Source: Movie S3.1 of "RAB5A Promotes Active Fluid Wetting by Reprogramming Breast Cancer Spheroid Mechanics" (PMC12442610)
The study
The authors place spheroids of MCF10.DCIS.com human breast carcinoma cells on matrix-coated surfaces, where they spread from a 3D cluster towards a 2D sheet ("wetting"). They test what raised levels of the endosomal protein RAB5A, switched on with doxycycline, do to adhesion, mechanics and movement.

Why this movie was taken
To follow focal adhesions, the sites where cells attach to the substrate, in live spreading spheroids. Cyan is GFP-paxillin, a focal adhesion protein. Left: control, labelled EV (the methods say that controls for this type of experiment were the same inducible RAB5A cells without doxycycline, so the label may not mean a separate empty-vector line). Right: RAB5A-expressing. The substrate is fibronectin-coated. Spinning disk confocal, 63x oil objective, one frame every 30 s for 20 min (printed clock 0 to 1200 s), started at some point between 2 and 10 h after seeding. Scale bar 25 µm.

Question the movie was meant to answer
How do paxillin-marked adhesions and the spheroid edge behave over 20 min, and do they differ between control and RAB5A-expressing spheroids?

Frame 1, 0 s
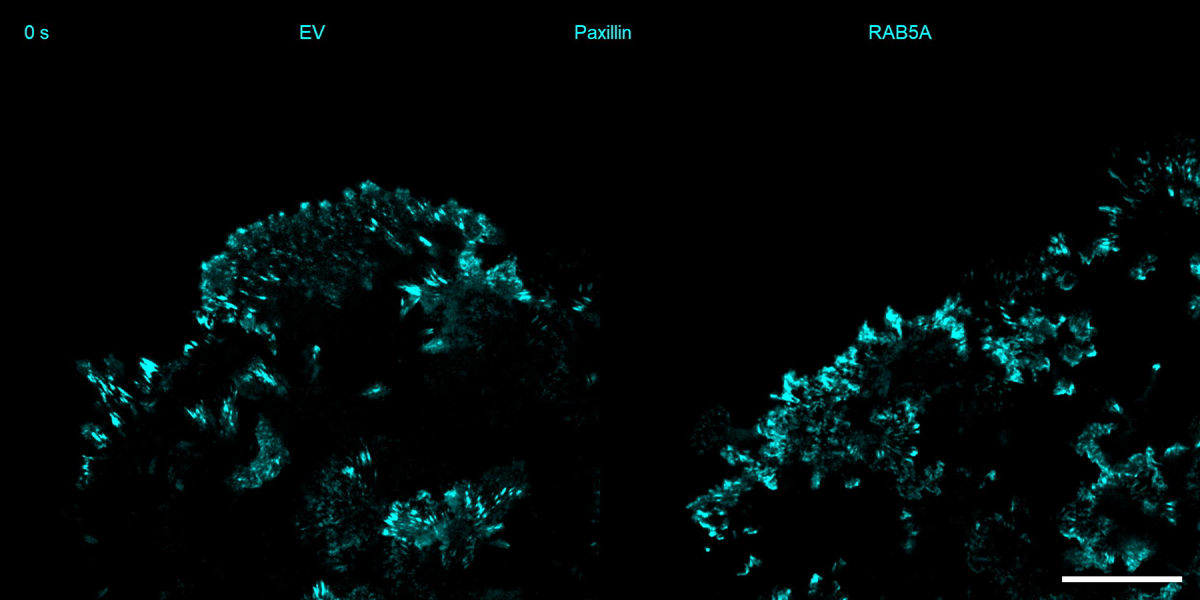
Carcinoma cells at the rim of each spheroid are gripping fibronectin to pull a 3D cluster out into a sheet. Integrins bind the matrix, and paxillin joins the complexes that couple them to actin. In migrating cells generally, actin polymerisation pushes a lamellipodium forward, small nascent adhesions form beneath it, and some elongate under actomyosin tension while others disassemble. Spreading depends on this turnover and on the balance between substrate grip and cell–cell cohesion. RAB5A drives early endosome traffic, including that of integrins, so raising it could change where adhesions form and how long they last.

In the control, a lobe about 60 µm wide already has a smooth, convex front studded with small paxillin spots, with discrete streaks behind, many pointing roughly outward: the layout expected of a lamellipodium with maturing adhesions. Neighbouring cells carry thicker streaks, probably under more tension. In the RAB5A spheroid, paxillin instead fills dense, partly net-like patches along a jagged edge and beneath cells further in, although one neighbouring cell keeps separate, radial streaks. Dark interior regions may lack adhesions, lie above the focal plane or express little GFP-paxillin. One still cannot show turnover or edge speed, and single fields may differ by chance.

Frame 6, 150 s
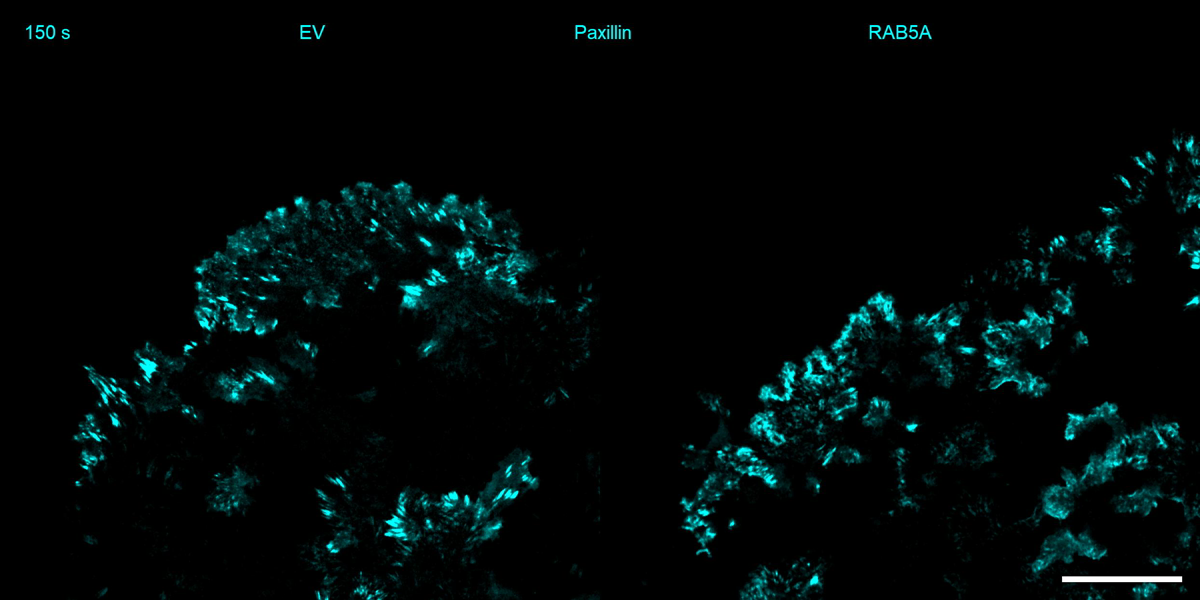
RAB5A cells already push the spheroid's rim outward, while most of the control edge holds. The main RAB5A rim gains about 3 µm in 150 s, more than 1 µm per minute. Its individual adhesions barely shift from frame to frame, so the margin probably advances by assembling new adhesions ahead of old ones, which stay fixed to fibronectin until they disassemble. In the control, the lobe's crest gains only about a micrometre and one flank 2–3 µm. Many streaks behind it stay in place, as expected of adhesions held under tension. Deeper in, a curved paxillin patch shrinks to a small cluster, while a neighbouring cell gathers its paxillin into clearer streaks, so control adhesions also turn over.

Behind the RAB5A rim, the dense patches break up and regroup: the large patch thins, while paxillin stays concentrated along the jagged margin. Further inside, rounded lobes with diffuse paxillin and brighter borders extend roughly 6 µm beneath the cluster, probably as thin protrusions like the cryptic lamellipodia known in other epithelia. Fast RAB5A-driven integrin recycling could favour this, but the movie does not show trafficking, and lifting from the focal plane could explain some losses.

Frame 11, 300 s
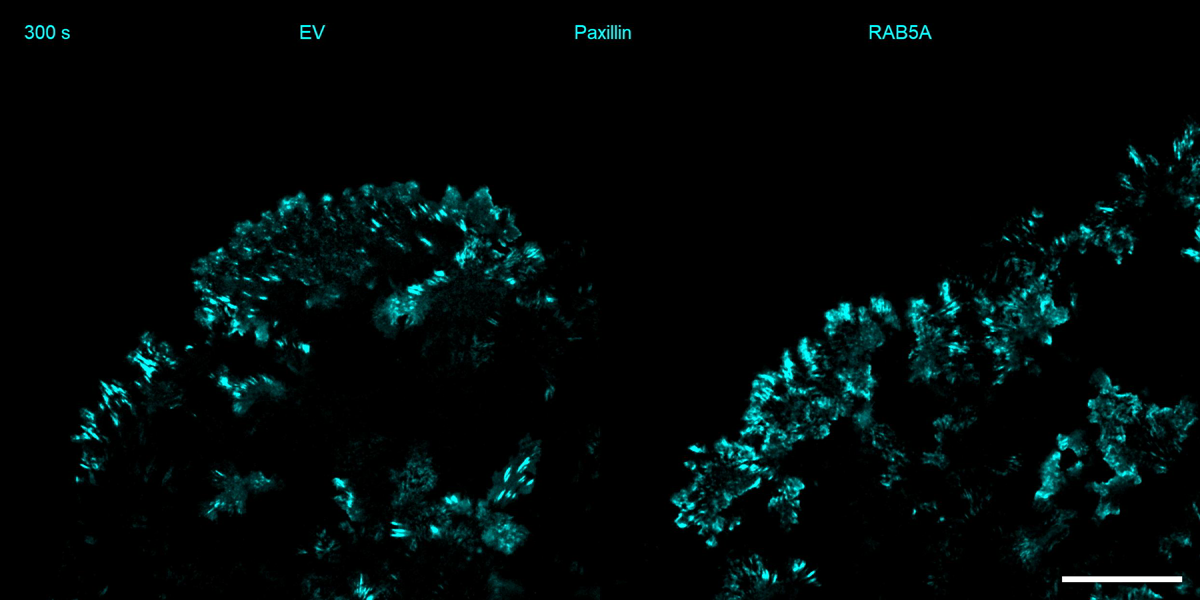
RAB5A cells rebuild their attachments while carrying the edge steadily outward. Just behind the rim, paxillin fills in as a mesh of short streaks, restoring the region that had thinned, and most of the margin gains another 2–3 µm, with one rim cell pushing out by about 5 µm. Deeper in, the broad lobes join by about 210–240 s, then gaps open with bright, concave borders, and by 300 s they are separate fragments; the lowest lobe has mostly faded. This extension followed by withdrawal fits transient protrusions beneath the cluster, probably actin-driven growth and then contraction, though lifting from the focal plane remains possible.

The control lobe keeps its arc and many of its streaks, with its crest nearly still and a few micrometres of tab-like protrusion on one flank. Its inner cells do remodel: one adhesion cluster breaks up beside thick streaks that persist, and a diffuse patch appears next to them. So the contrast so far is both in how extensively adhesion areas reorganise and in how far the margin moves.

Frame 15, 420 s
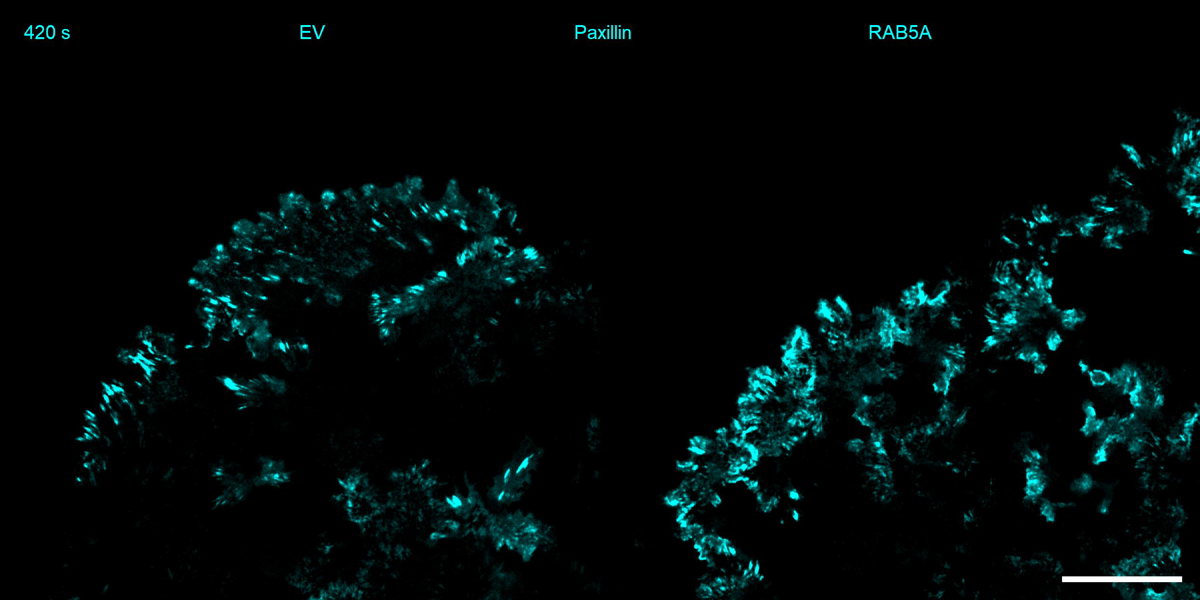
RAB5A cells keep dismantling and rebuilding adhesions at both the rim and the interior, and the outer margin gains about 2 µm more. One rim cell loses the streaks across its base, leaving paxillin in a band near its front and along its inner side. Its neighbour, across a widening gap, spreads streaks out around a dimmer centre, a layout suggesting traction in several directions. Behind them, a faint sheet with a thin curved border appears by about 360 s and breaks up by 420 s, consistent with another short-lived protrusion beneath the cluster. Further in, the remaining lobes fragment, and one leaves a small paxillin-edged loop, probably membrane still attached as the sheet retracts.

The control lobe keeps its arc and many streaks, but its inner cells are active too: a diffuse patch becomes an elongated band of streaks, as if adhesions matured under tension. Elsewhere, thick streaks fade beside others that persist, so control adhesions are not uniformly stable. Control paxillin also drops by about a fifth across the whole field between 330 and 390 s, more likely a focus or illumination change than disassembly everywhere at once. The difference in remodelling is therefore one of degree.

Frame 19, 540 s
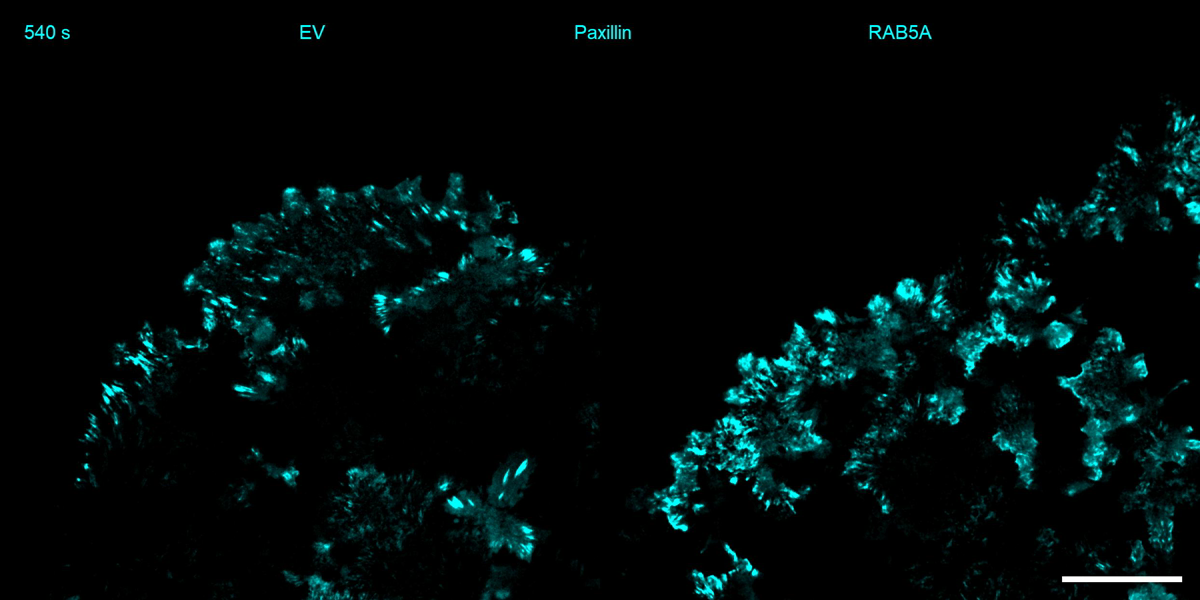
RAB5A cells switch from withdrawing to re-extending beneath the cluster, so the retraction seen up to 420 s was one phase of a repeated cycle. The interior lobe that had shrunk to a loop and fragments refills by about 510 s, leaving paxillin concentrated along a concave border, and a nearby narrow patch widens into a fan. Probably, fresh actin-driven protrusion forms new adhesions from footholds that survived. Another patch shifts about 5 µm across the gap between rim cells and meets its neighbour's adhesion area by 540 s, as that neighbour loses streaks on the facing side. Contact may trigger this loss, but one encounter cannot show it. The rim also turns over: one stretch breaks while another gains streaks and advances roughly 3 µm.

The control lobe keeps its arc, with one tab lengthening slightly. The recently formed inner band thins mid-length, so its maturation was only partly lasting, while thick streaks in a deeper cell persist.

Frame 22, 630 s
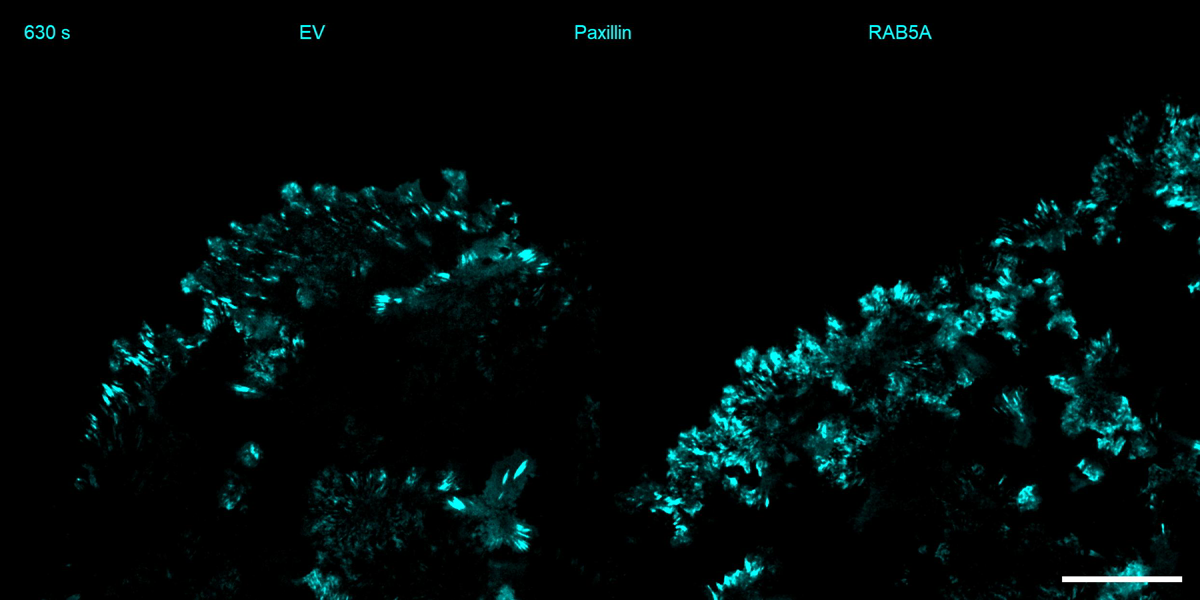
RAB5A cells again swap ground beneath the cluster: some adhesion areas collapse while others grow beside them, and the rim slows, gaining about 1 µm where it does not slip back. The fan-shaped contact that had widened by 510 s narrows within 30 s. By 600 s its inner end hangs by a thin paxillin-poor strand, and by 630 s only a few parallel streaks remain at its outer end. The detached foothold grows into a compact patch. This looks like tension tearing a thin protrusion between two anchors, one of which then re-extends, although a neighbouring cell could own that patch. The larger lobe beside it, refilled from the loop, keeps its inner part but thins on its outer side.

Nearer the rim, an arc of radial streaks thins as an adjacent patch spreads roughly 7 µm inward, and fine streaks fill part of the gap behind the front. A rounded rim knob turns into a brush of short streaks without advancing, probably as its adhesions align under pull.

Control cells keep the lobe's arc and many thick streaks; inside, one small cluster disperses while patches form nearby, so their remodelling stays more local.

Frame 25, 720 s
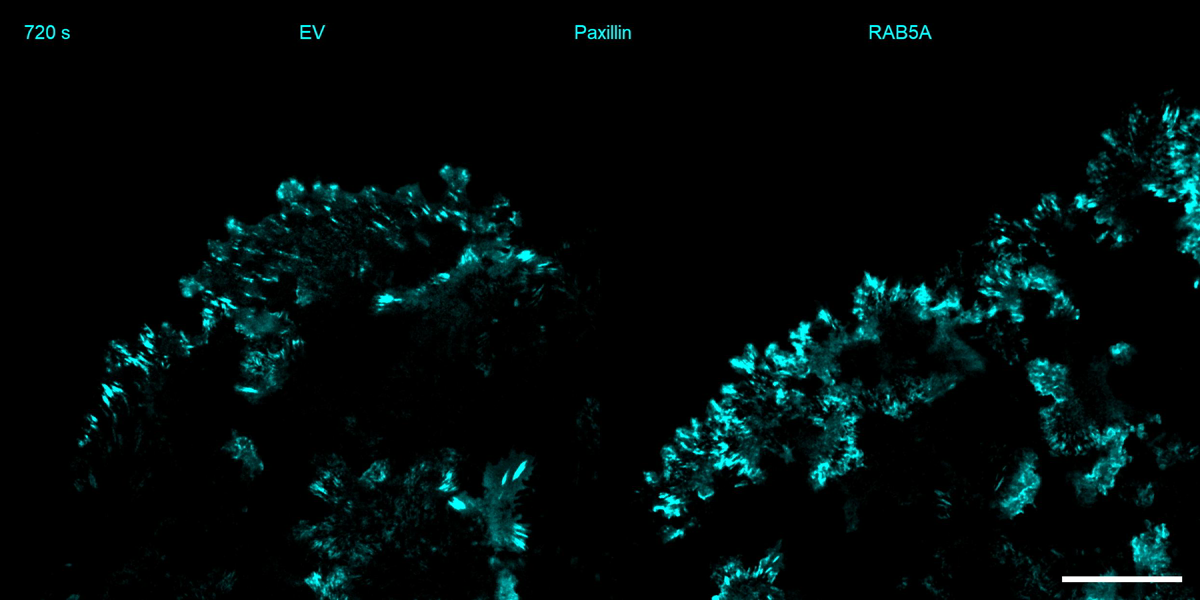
RAB5A cells now clear adhesions from the middle of their contact areas and build them at the margins. Just behind the rim, the mesh of short streaks disassembles, mostly after 660 s, leaving a paxillin-poor hollow framed by the bright rim and a narrower inner band. A diffuse, straight-edged wedge widens beside it, probably thin cytoplasm close to the substrate with few assembled adhesions. Central lifting could also darken the hollow.

Beneath the cluster, the last streaks of the torn lobe almost vanish within 30 s, while its former foothold grows from about 5 to 13 µm long. That growth needs no visible link to the lost end, which keeps a separate cell possible. A nearby island rearranges into a fringe of fine streaks around a dimmer centre, and one rim cell opens into a radial fan. The outer margin moves forward along nearly its whole length, by a little over 1 µm in 90 s, so clearing behind the front accompanies advance.

Control cells hold the lobe's arc and many thick streaks, but a deeper rosette spreads a few micrometres and two small clusters give way to one patch.

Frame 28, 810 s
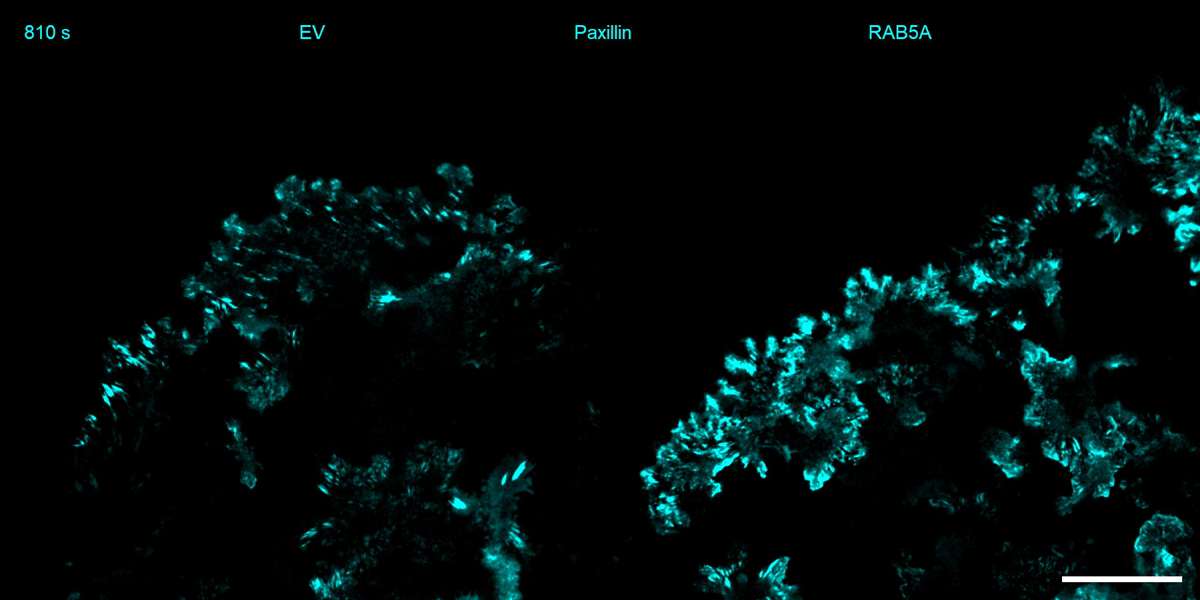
RAB5A cells withdraw the poorly anchored parts of their contact areas and keep or extend the better anchored ones. The diffuse wedge beside the hollow narrows by 750 s and is only a faint remnant by 780 s, while the inner band it met shortens to a patch. This supports the earlier reading of thin cytoplasm with few adhesions: little held it against contraction, although lifting would look similar. The paxillin-rich rim instead moves outward by about another micrometre, and by 810 s a rounded lobe about 5 µm wide grows inward from the remaining patch.

The nearby rim cell's radial fan collapses into a band, leaving small isolated clusters that probably mark adhesions slow to disassemble. The former foothold, still growing until 720 s, now shrinks from about 14 to 10 µm. Next to it, two islands spread into one near-continuous area with thicker streaks.

Control cells keep the lobe's arc and many streaks. Paxillin dims by about a fifth across lobe, side rim and deeper cells together within 90 s, too abruptly for steady bleaching, so a focus or illumination change is likelier. An inner patch widens while a small cluster narrows.

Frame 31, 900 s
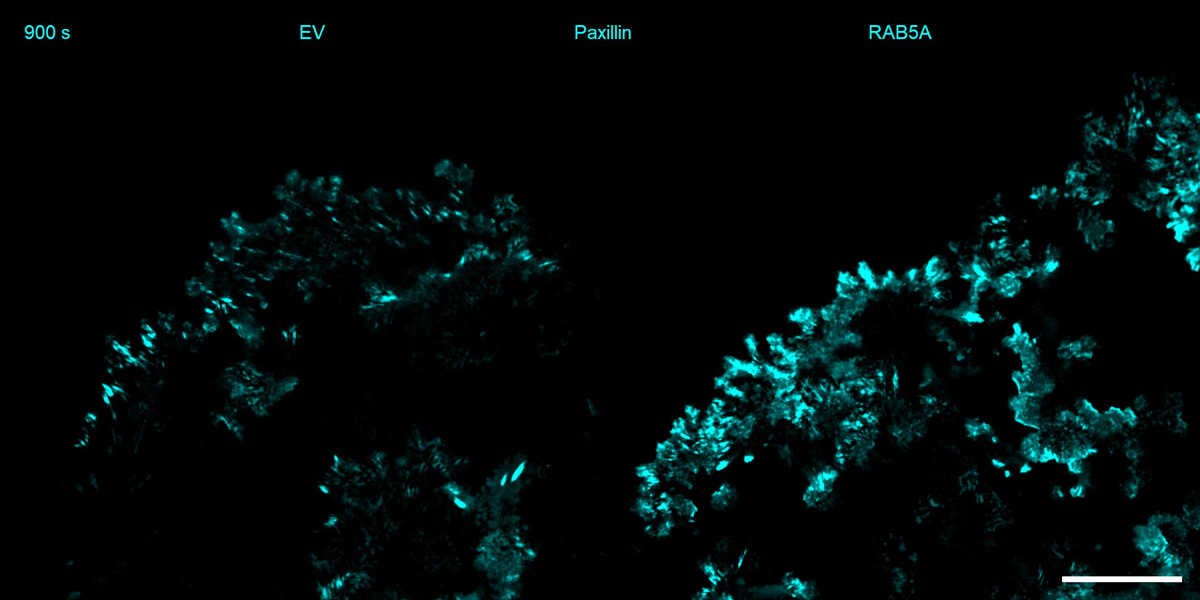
RAB5A cells re-cover part of the hollow behind the rim while pulling in adhesion areas elsewhere, so clearing a region does not end its use. The small inward lobe becomes a straight paxillin-edged border by 840 s, then a broader diffuse sheet by 870 s. By 900 s the sheet is a faint mesh beside the inner rosette, whose dim centre has filled with streaks. Protrusion followed by adhesion assembly probably drives this; re-settling onto the focal plane could contribute.

Deeper in, the compact patch withdraws, stranding bright clusters at the end facing away from the rim, probably adhesions that outlast the retracting membrane. Its neighbour's broad island loses a side arm and becomes a narrow column with sharp paxillin borders, while a separate patch forms beside it. At the rim, the shortened inner band draws into a bright tip, and a paxillin link joins it to the rim cell by 900 s. The outer margin creeps on by roughly 1 µm.

Control cells keep the lobe's arc and thick deep streaks, although one inner cluster about 14 µm long largely disassembles. Paxillin dims by about another fifth across the whole control field, again more like a focus or illumination change than local turnover.

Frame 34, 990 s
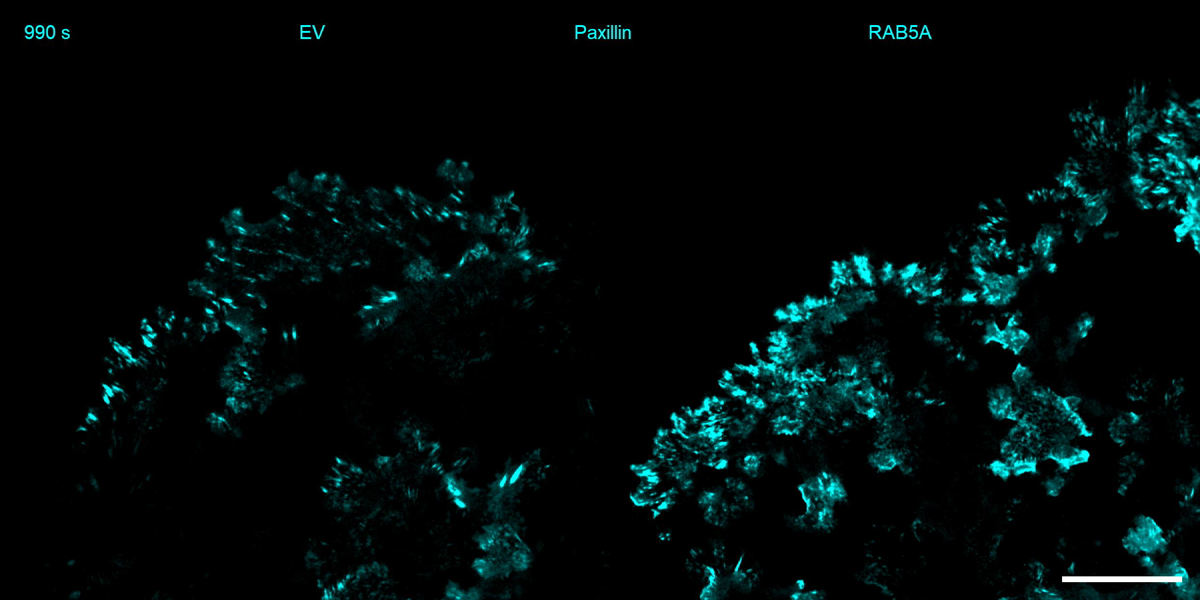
RAB5A cells split one elongated contact and spread the half that still has a broad base. The narrow column beneath the cluster, about 20 µm long at 900 s, thins in the middle and breaks by 930 s. Its outer part draws into a small island with concave edges and pointed corners, as expected of membrane pulled between a few anchors. By 960 s its inner part has merged with the broad area below and fanned out to nearly 20 µm across, with fine spots inside and thick paxillin borders, probably nascent adhesions behind margins under tension.

At the rim, the link reported at 900 s breaks within 30 s and its inner band collapses to a spot, so that contact was not durable. The adjoining rim cell's inner patch widens, and nearby rim paxillin splays into streaks. The margin advances unevenly: some stretches gain 1–2 µm while others stall.

Control cells keep the lobe's arc and deep thick streaks; one inner patch narrows while a small cluster forms elsewhere. Their paxillin brightens slightly again, which bleaching cannot explain.

